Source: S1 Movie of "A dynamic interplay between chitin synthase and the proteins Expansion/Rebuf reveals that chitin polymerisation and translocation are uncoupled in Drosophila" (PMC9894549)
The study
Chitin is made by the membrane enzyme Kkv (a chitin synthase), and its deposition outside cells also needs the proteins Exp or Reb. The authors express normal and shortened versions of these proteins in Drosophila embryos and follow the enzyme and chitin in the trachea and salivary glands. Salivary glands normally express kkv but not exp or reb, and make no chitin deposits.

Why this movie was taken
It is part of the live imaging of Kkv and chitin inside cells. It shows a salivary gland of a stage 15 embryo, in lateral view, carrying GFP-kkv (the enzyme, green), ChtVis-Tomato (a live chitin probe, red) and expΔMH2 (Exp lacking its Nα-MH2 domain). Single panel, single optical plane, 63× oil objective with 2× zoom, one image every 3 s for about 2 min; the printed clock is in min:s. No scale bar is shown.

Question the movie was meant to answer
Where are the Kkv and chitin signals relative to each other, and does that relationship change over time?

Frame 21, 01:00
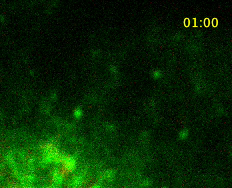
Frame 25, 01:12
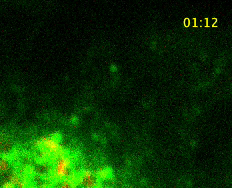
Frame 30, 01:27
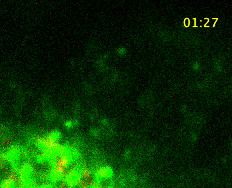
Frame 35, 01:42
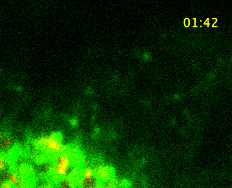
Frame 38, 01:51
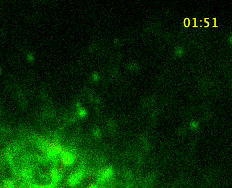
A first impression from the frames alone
Gaps in the Kkv mesh differ: some hold chitin, others hold neither signal. Seen: rounded Kkv patches and rims surround gaps; a few gaps and edges keep strong chitin in the same places through 01:12-01:45, while neighbouring gaps stay dark in both channels. Inference: if all gaps were one continuous lumen filled with chitin, similar labelling would be expected. The pattern suggests separate compartments with unequal filling, membrane pockets holding local clumps, or chitin trapped under apical membrane beside chitin-free secretory granules. With Exp lacking Nα-MH2, unequal filling could reflect polymer that accumulates locally instead of being passed out, but no control is shown.

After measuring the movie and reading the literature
Untransported chitin sits in scattered apical clumps
In one fly salivary gland that makes chitin but cannot export it, chitin forms a few clumps that stayed in place for about 35 seconds in an enzyme-rich zone, so 4 of 11 holes in the enzyme pattern overlapped chitin and 7 did not.

What cannot be tested comes first. The movie has no membrane or lumen marker, no depth series and no live control, so it cannot show whether a gap is a compartment or which side of the membrane a chitin clump is on. Everything measured is from one gland.

These cells make extra chitin but, with Exp disabled, do not pass it out. Early on, the plane lies in the cytoplasm. Later a Kkv-rich zone enters the lower left, and both colours brighten and dim together, as expected when a structure moves through focus. I infer that it is the apical face seen at a grazing angle. In the same genotype S2E shows mottled apical Kkv with dark holes, although that is a projection.

The first reader's contrast is there: 4 of 11 Kkv-poor gaps carry clear chitin signal and 7 carry little. Two of the four share one clump. The order persists between the early and late halves. 'Empty' gaps still have more of both signals than cytoplasm, probably from blur.

However, the gap is not the right unit. Of 8 bright clumps, 4 lie over above-average Kkv and 4 over below-average Kkv. Correlation, overlap and distance tests show no preference. The correlation test detected a full planted preference in 40 of 40 simulations and a half preference in 29 of 40, so a strong bias is unlikely and a weak one remains possible. Scattered clumps over a patchy enzyme will cover some holes and miss others.

The expectation of a filled lumen also does not fit this genotype. The authors report large apical chitin deposits that are intracellular and not in the lumen. Fig 4C shows red clumps among green patches, and Fig 1I shows clumps beside the apical line. An earlier paper reported chitin particles in the apical region in glands strongly expressing kkvGFP. Some red at the inner ring edge in Fig 4C leaves room for a little lumen-facing chitin, and the membrane marker was not tested on the apical pool, so membrane pockets are not excluded.

What remains undescribed is small: 5 of 5 apical clumps moved at most 2.2 px net in 33 s, while 6 of 7 trackable cytoplasmic spots moved 4.5-12 px. Half of the 14 cytoplasmic spots were lost at once and the tracking was crude, so anchoring is a suggestion only.

Conclusion: real but ordinary. The unequal gaps are best explained by the patchy, retained apical chitin that the paper already shows.

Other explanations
1. Separate membrane-bound compartments filled unequally: about 9%. For: 4 of 11 gaps bright, 7 of 11 dim. Against: no detectable clump preference for gaps; free chitin puncta lacked CD4-mIFP (Fig 4N). That marker was not tested on this apical pool, so the rival remains open.
2. Holes are lumen or membrane folds with small amounts of extruded chitin in some: about 7%. For: red near the inner edge in Fig 4C. Against: authors' orthogonal section and statement (Fig 4C').
3. Mostly optical or display effect: about 8%. For: up to 18.5% saturated green pixels, single plane, tilt unknown. Against: same null result in unsaturated frames; gap (42,167) stayed at R 6-40 in frames 21-40 while clump (61,167) went 46-249; saturated green at (75,152) has R only 12-51 in frames 25-36, so bleed-through cannot explain the clumps. The depth sampled is unknown.
4. One continuous chitin-filled lumen: about 1%; this genotype does not fill the lumen according to the paper.

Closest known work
Nearest: PMC9894549 (source, opened): same genotype, patchy apical intracellular chitin. Left over as new: only the near-stationarity of 5 clumps and the absence of a detectable gap preference, in one gland.
PMC4305360 (opened by passages): strong kkvGFP in salivary glands gives chitin particles in the apical and membrane region that do not colocalise with kkvGFP-positive vesicles; no ExpΔMH2 and no account of Kkv gaps in the passages read.
PMC12431666 (opened by passages): intracellular chitin puncta when Kkv is expressed alone in salivary glands; no apical gaps described in the passages read.
PMC12456955 (opened by passages): studies the salivary gland apical matrix as a non-chitinous one; background.
PMC10532232 (not opened): intracellular chitin in live butterfly wing cells; different system.

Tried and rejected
Bleed-through as the sole source of red: rejected. Duplicate frames: none. Saturation as sole cause: unsaturated frames give the same null. Preference of chitin for gaps: not found by overlap, correlation or distance; the correlation test detects planted strong preference but only 29 of 40 at 50%. Per-frame peak tracking of clump (61,167): median step 4.1 px because the elongated clump has competing peaks, net only 1.4 px. Repeat in S2 Movie: no mesh visible. Depth profile per gap: not possible in a single plane.

